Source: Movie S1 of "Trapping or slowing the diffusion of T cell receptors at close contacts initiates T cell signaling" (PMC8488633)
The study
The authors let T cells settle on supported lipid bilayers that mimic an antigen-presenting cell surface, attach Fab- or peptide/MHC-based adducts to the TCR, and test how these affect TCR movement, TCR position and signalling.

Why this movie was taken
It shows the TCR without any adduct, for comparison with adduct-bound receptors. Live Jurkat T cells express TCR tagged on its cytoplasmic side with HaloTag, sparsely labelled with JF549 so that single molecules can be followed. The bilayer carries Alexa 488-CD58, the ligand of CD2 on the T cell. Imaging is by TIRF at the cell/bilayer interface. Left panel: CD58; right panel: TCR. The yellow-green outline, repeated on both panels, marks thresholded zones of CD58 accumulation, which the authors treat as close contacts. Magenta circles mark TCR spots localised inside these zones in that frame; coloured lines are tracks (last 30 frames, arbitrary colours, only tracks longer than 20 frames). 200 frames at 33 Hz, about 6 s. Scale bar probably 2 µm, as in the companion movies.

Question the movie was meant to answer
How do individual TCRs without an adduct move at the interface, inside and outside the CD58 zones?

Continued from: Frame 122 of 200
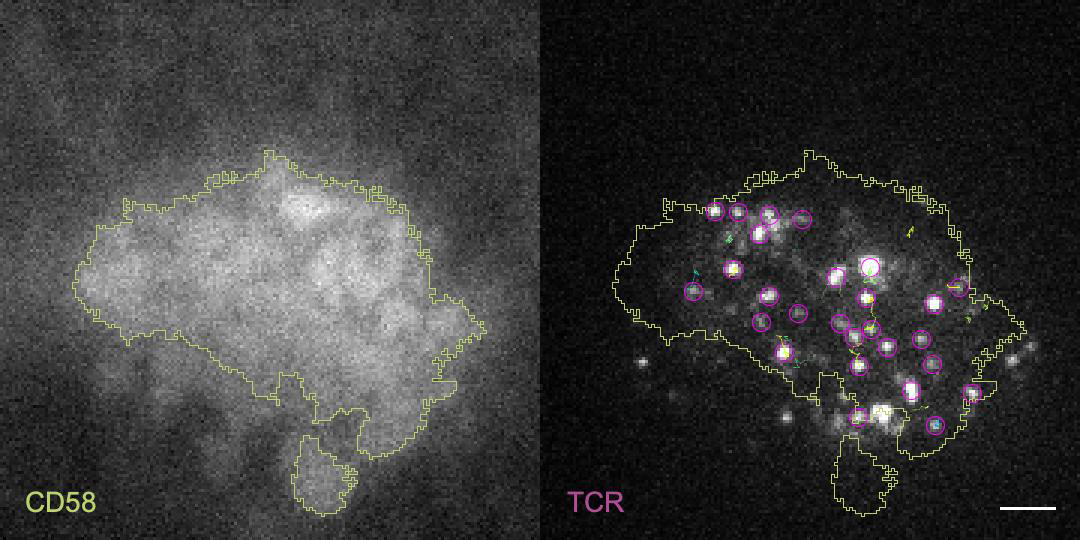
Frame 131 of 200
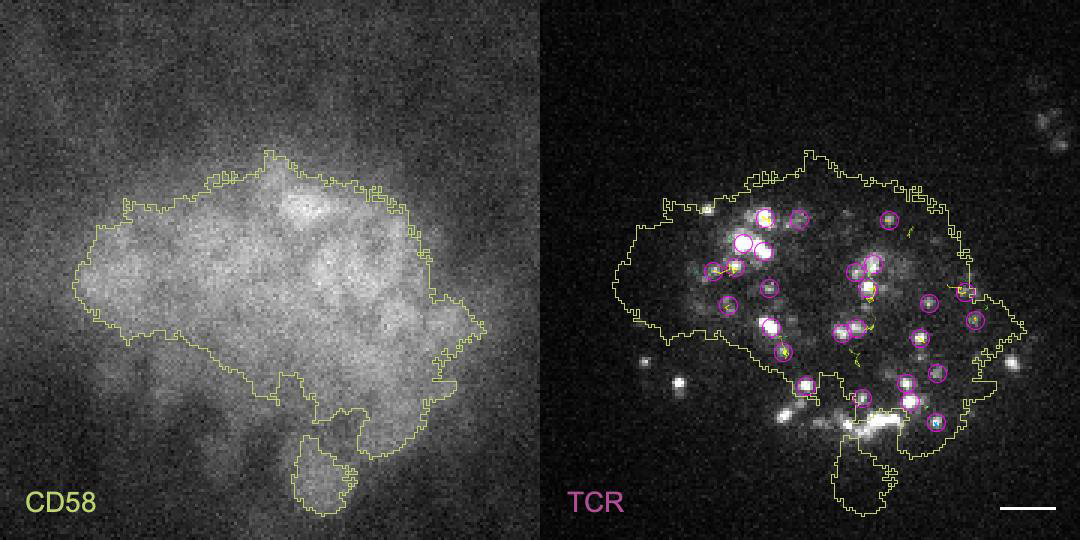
The TCR pools turn over again within about 0.3 s. The intense spot on the far side of the centre breaks into several smaller spots and dims, so it was not a stable microcluster. Some of its haze remains, consistent with receptor-bearing vesicles below the membrane. Meanwhile, the upper-contact group draws into a few bright, touching spots toward the sparse side, with no receptors traceable between the two pools.

Around the notch, TCR signal spreads into a chain just outside the outline, then partly fuses into an elongated mass against the lower lobe. Crowded receptors or vesicles could gather there without a barrier to entry. A TCR just inside the lower margin brightens late as signal outside it changes; entry is possible, but so is overlap.

Near the far margin, the bright TCR that recently appeared dims abruptly but a faint spot stays in place, suggesting several labels. The lower-lobe receptor remains fixed. Dim spots appear several micrometres outside only at the end, too briefly to interpret.

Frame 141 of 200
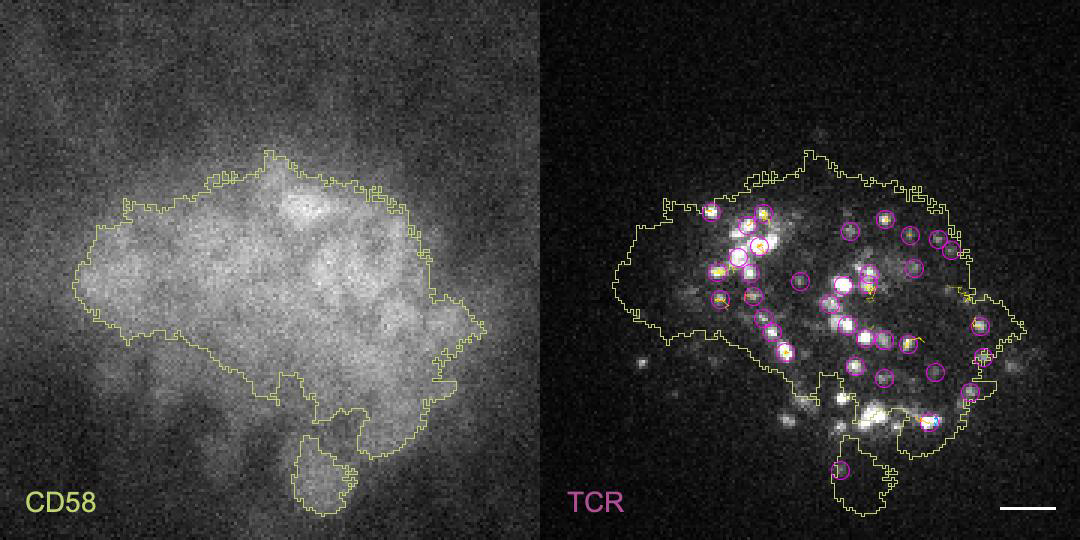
The TCR pools turn over again in about 0.3 s, now mostly in the lower half of the contact. In the centre, scattered spots draw into an elongated bright group, which separates late as an arc of TCRs forms from the centre toward the lower lobe. A crowd along the lobe's notch-facing side brightens, then largely vanishes within two or three frames. Outside the notch, the elongated mass splits into spots and ends as a compact mass, so neither pool behaves as one rigid cluster. Loosely confined receptors or vesicles near the membrane still fit.

In the lobe, another tracked TCR comes to overlap the fixed receptor, but closeness does not prove binding. Receptors also persist along the sparse far margin.

The TCR that brightened inside the lower margin dims quickly, weakening the entry I suggested. At the upper margin, a nearly static TCR becomes counted inside, again only straddling the edge. One dim spot appears at the satellite's edge in the last two frames, too briefly to show access.

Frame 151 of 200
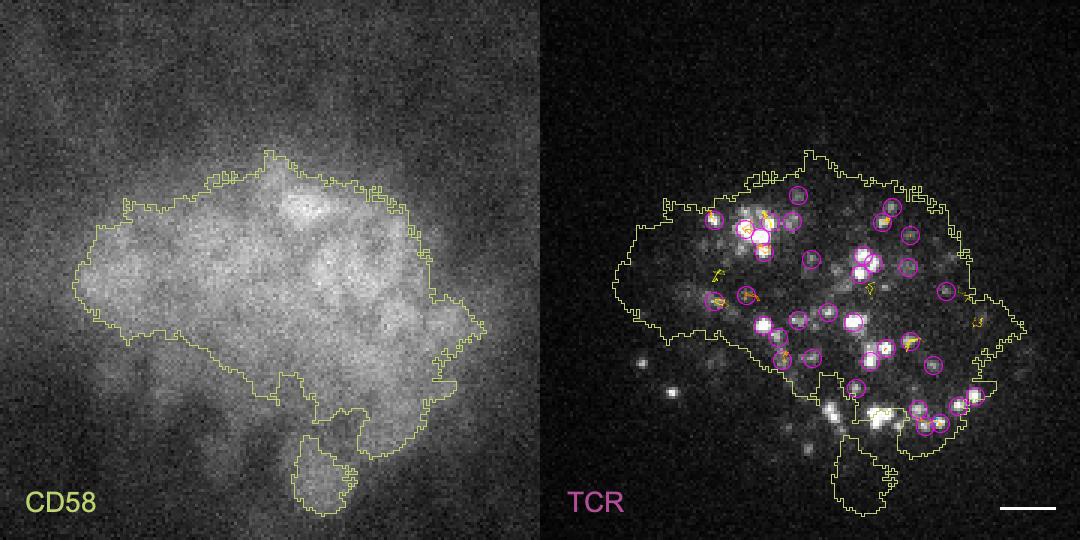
The TCR pools break up and regather again over about 0.3 s. The arc from the centre toward the lower lobe separates into three small bright groups, while the group near the upper sparse side draws together inside a diffuse haze. Receptors may be overlapping by chance or briefly sharing local confinement, and the haze leaves room for vesicles below the membrane.

In the lower lobe, the fixed TCR and its visitor resolve into two neighbours about 0.5 µm apart (assuming the 2 µm bar), so their overlap needed no binding. More TCRs line the lobe's outer edge.

A TCR holds nearly still at the rim of the densest CD58 patch for five frames, about 0.15 s, brightens and then vanishes. It shows that unmodified receptors come right up to dense CD58, but not that they enter its core. At the satellite's edge, the dim spot disappears, then briefly returns nearby, making access there more plausible.

The notch mass rearranges, straddling the outline without clear entry. Well outside, one spot brightens almost in place, perhaps a vesicle or membrane approaching the bilayer.

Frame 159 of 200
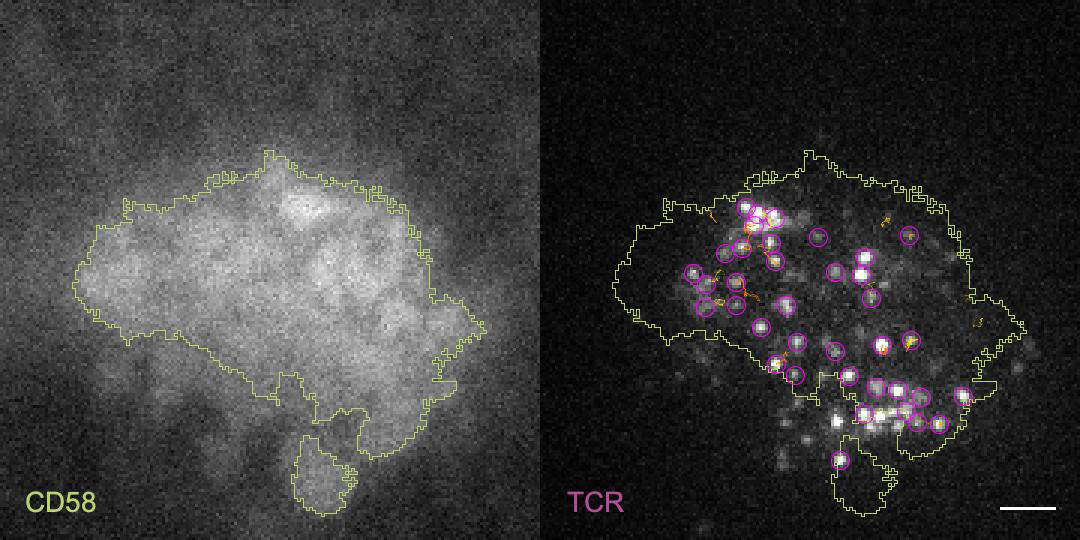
The TCR pools again open and regather, now within about 0.25 s. The upper-contact group spreads into a loose array of separate spots for roughly 0.1 s, then draws together toward the upper margin. In the lower lobe, signal gathers into one intense spot, holds for about three frames, then splits into several, so this too was no stable microcluster. The notch mass also breaks up late, leaving a nearly continuous row of spots across the outline. Exchange is plausible, but no receptor can be followed across.

A bright TCR appears abruptly at the satellite's edge, close to where the dim spot returned, and holds almost still for about 0.15 s. That strengthens the case for access there, though its origin is unseen and it stays peripheral.

Beyond the lower margin, two static spots, one long in place and one that brightened about 0.25 s before, vanish in the same frame. Simultaneous loss favours a membrane patch lifting from the bilayer over independent bleaching. Inside, a fixed receptor persists above the lobe, while another near the far margin disappears in place at the end.

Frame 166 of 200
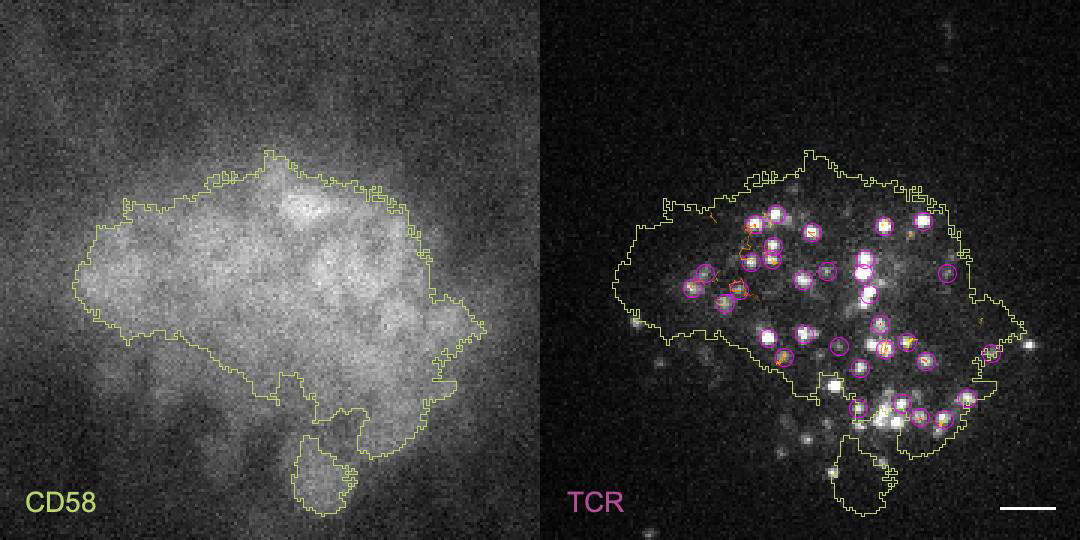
The TCR pools turn over again within about 0.2 s, without any group settling into a microcluster. The upper-contact group opens and loses its haze, leaving a few separate spots, while the stacked pair on the far side of the centre grows into a column of three or four touching spots. Lateral gathering or vesicles nearing the membrane could build that column. Above the lobe, the fixed TCR stays put as a second, equally static one appears about 0.9 µm from it.

At the satellite, the edge TCR drifts about 0.6 µm (assuming the 2 µm bar) in small steps from just inside to just outside and dims. It can be followed through the crossing, but it never leaves the boundary's immediate neighbourhood. Another TCR is visible on the satellite's opposite edge for several frames, further supporting access.

A bright TCR appears in the small inlet beside the notch and holds still there. It could have left the contact from a nearby pair, but one of them remains inside, so its identity is uncertain. Beyond the tip, a spot brightens nearly in place, perhaps as membrane or a vesicle approaches. Near the upper far margin, two bright TCRs appear abruptly. One lies within about 0.1 µm of the receptor that vanished there some 0.2 s earlier and is equally bright, so that loss was probably a blink rather than bleaching.

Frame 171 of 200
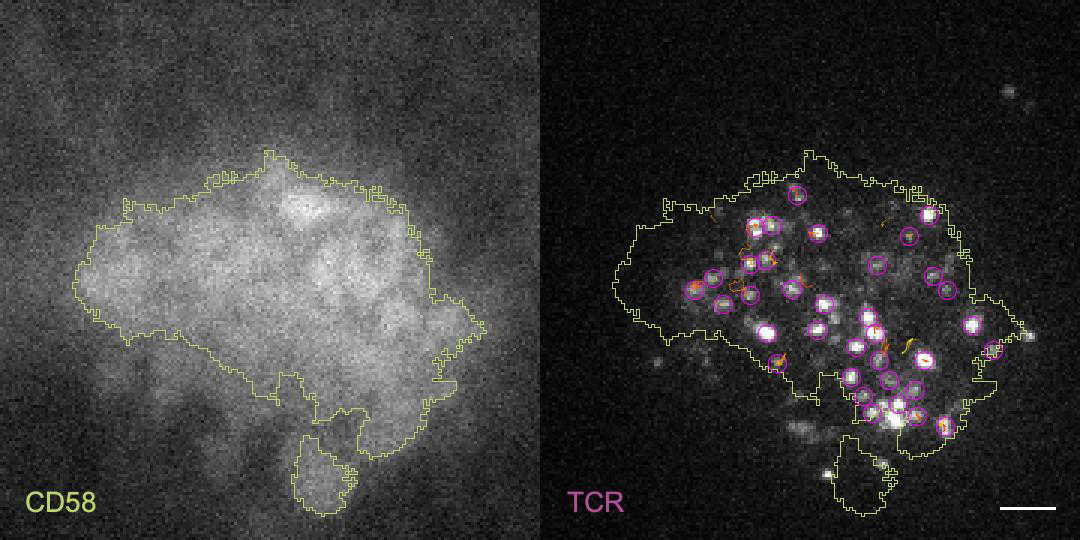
The TCRs redistribute from the far side of the centre toward the lower lobe within about 0.15 s. The touching column holds briefly, then opens into a chain reaching toward the inlet beside the notch; its upper end then thins and its haze fades. The change is too fast and collective to follow receptor by receptor. Diffusion from a crowded pool, or vesicles leaving the evanescent field while other receptors appear lower down, could both explain it.

At the inlet, the bright TCR dims and shifts to the outline, and a spot just inside then persists for four frames, about 0.7 µm from the start (assuming the 2 µm bar). The small successive steps make this the best candidate for entry so far, though the brightness drop and close neighbours leave identity unproven.

Above the lobe, the receptor that had stayed fixed slips about 0.4-0.5 µm within two frames and is lost, so its long arrest was reversible trapping rather than permanent anchoring. The static neighbour that joined it stays put and brightens. One of the two bright TCRs near the upper far margin vanishes in place, probably by bleaching or blinking, while another appears abruptly near the far tip and persists, its origin unseen.

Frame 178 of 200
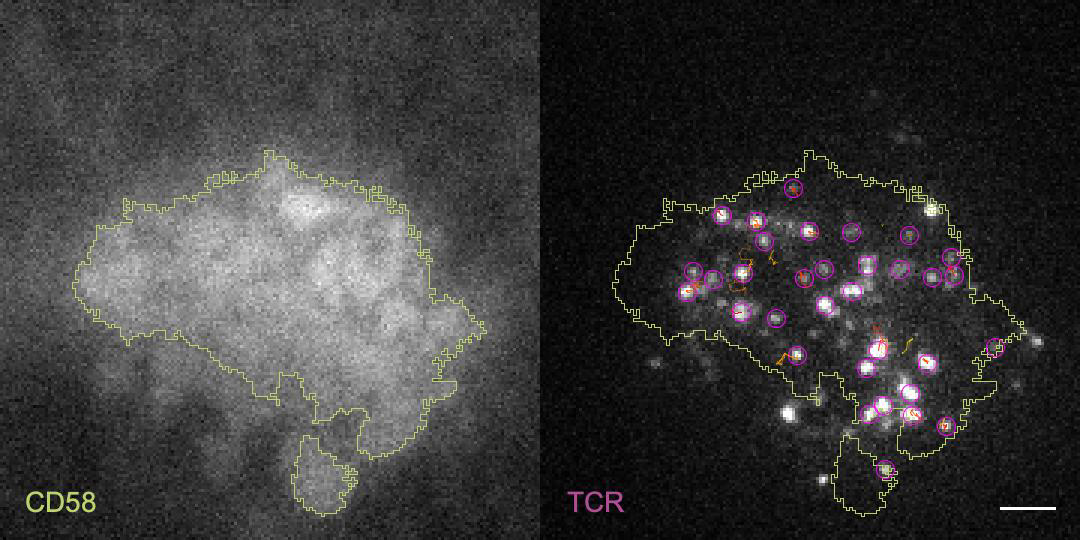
The bright TCR mass at the lower lobe breaks down abruptly. It straddles the outline for most of this roughly 0.2 s, then loses its outer part within one or two frames, leaving separate receptors inside. Collective loss suggests dispersal or vesicle retreat. Dim TCRs outside the neighbouring margin meanwhile give way to one compact bright spot, but nearly 4 µm separates the sites (assuming the 2 µm bar), too far for direct transfer.

In the centre, TCRs form a transient diagonal row that loosens by the end, while a tight bright spot toward the sparse side splits into dim ones. Again, gathering does not mature into stable clusters.

A tracked TCR moves about 0.7 µm inward from the lower margin in small steps, so that edge does not hold it, though it began inside and never shows entry. Near the upper sparse margin, a TCR appears, stays put and brightens. The recent far-tip arrival dims, then vanishes, consistent with several labels or membrane retreat. The fixed receptors in and above the lobe persist.

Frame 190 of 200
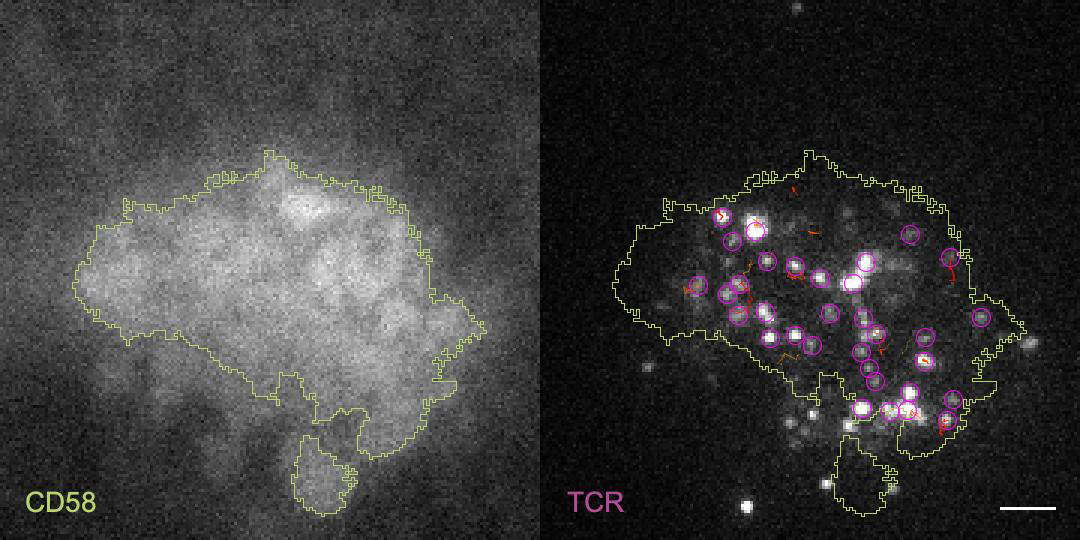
The TCRs outside the contact prove as loosely assembled as those inside. Over about 0.35 s, the compact bright spot beyond the lower margin elongates, dims and gives way to several faint spots spread outside the outline. Diffusion fits, as do vesicles separating or retreating; none can be followed into the contact.

Inside, the central TCRs string out into a row, separate, then gather late into a bright pair with haze, while dim receptors form a chain toward the inlet. The upper-contact group likewise spreads and regathers.

One tracked TCR moves about 0.7 µm (assuming the 2 µm bar) along the far margin without clearly crossing it. The fixed receptor above the lobe keeps a close neighbour for about 0.3 s without merging, so proximity again need not mean binding.

Two neighbouring upper-margin TCRs vanish in successive frames at the end, hinting at local membrane lift, although two unrelated bleaching or blinking events are possible. Far outside, a bright spot appears abruptly, perhaps a vesicle, membrane touch or stray dye.

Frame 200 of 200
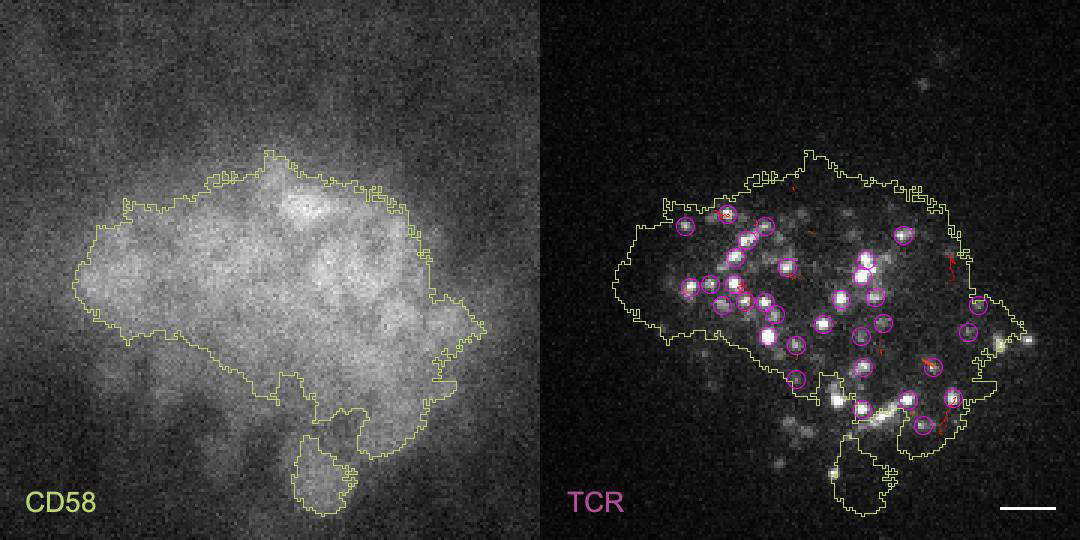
The TCR pools disperse once more over about 0.3 s, so the movie ends without a stable microcluster. The upper-contact group opens into a diagonal row, and the bright central pair spreads into a line of spots while its haze thins. At the lower lobe, the compact mass stretches into a band across the notch, and a bright spot becomes visible in the inlet, but overlap again hides any crossing.

One tracked TCR on the lobe's outer side moves about 0.8 µm (assuming the 2 µm bar) toward the main zone in small steps. A dim receptor already lay near its endpoint, so mislinking is possible. The receptor above the lobe shifts only about 0.4 µm. Another at the far margin fades nearly in place, and one at the satellite's edge flickers in and out of the count.

Overall, unmodified TCRs use the CD58 contact and its surroundings with mixed mobility. Entry remains plausible but unproven, and no signalling is measured here.

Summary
Live Jurkat T cells use CD2 to bind CD58 on the bilayer, which builds an adhesive contact where the membranes lie close. The TCRs, short and without adduct, occupied this zone from the first frame (0 s) and still occupied it at the end (6 s). They moved in mixed ways. Some stayed fixed for long periods: one at a far tip held within about 0.03 µm for 2.2 s. Arrest could end, as when a long-fixed receptor above the lobe slipped away near 5 s. Others paused and made excursions of roughly 0.4-1 µm (assuming the 2 µm bar), for example toward the lower lobe at about 2 s and from the central pool at 3.1-3.4 s. Bright pools in the upper contact, centre and notch repeatedly gathered and loosened within 0.2-0.5 s, and none became a stable microcluster. Diffusion with temporary trapping fits the single receptors; vesicles or crowding may contribute to the pools. Displayed TCR signal in the contact fell only about 15%, mostly in the first 1.5 s, so later losses by bleaching, blinking or leaving TIRF range were largely balanced by arrivals. The CD58 panel is a single image repeated in every frame, so contact stability is untested.

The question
Largely answered for the inside. Inside the CD58 zone, unmodified TCRs are abundant and mobile to different degrees: fixed, paused or wandering in small steps (frames 28-77, 104-113, 178-200). I saw no sustained directed transport. Receptors also reach the margins and sparse regions, so the contact is accessible to them.

Outside, no long tracks are drawn, but well-separated spots moved similarly: a median of about 0.06 µm per frame, against 0.08 µm inside, with many nearly immobile spots in both places. Some outside spots may be vesicles or stray dye, so this is only a rough comparison. Boundary exchange is plausible. One receptor drifted about 0.6 µm from just inside to just outside the satellite (frames 159-166), and a candidate entry lies near the inlet (frames 166-171), but no deep entry was followed. Reliable diffusion coefficients, the effect of adducts, and signalling need other data.

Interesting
1. Bright, hazy TCR pools recur at fixed upper, central and lobe sites although their spots rearrange within fractions of a second. The TCR pattern loses much of its resemblance to itself within about 0.3 s, yet the rest (correlation near 0.5) persists for over 4 s. Receptors may pass through lasting membrane traps or vesicle-rich regions beneath the surface. I am confident in the recurrence, not the cause. Surface-only TCR labelling, vesicle markers and actin imaging would separate them.

2. TCRs were counted in the densest CD58 patch only about a tenth as often per area as in the whole zone, in a few single frames, although one waited at its rim for 0.15 s (frames 146-150). Crowding by CD2-CD58 might lower occupancy. Confidence is low: about one in eight similar-sized areas was as empty, and other CD58-rich areas were not depleted. Occupancy maps across many cells would test it.

3. TCR spots persist or recur just outside the notch and far tip, and two outer spots vanished in the same frame (frame 156). Small membrane protrusions may touch the bilayer where CD58 has not accumulated. Confidence is moderate for recurrence and low for protrusions. A membrane dye, axial imaging and CD45 labelling could show whether these are contacts.

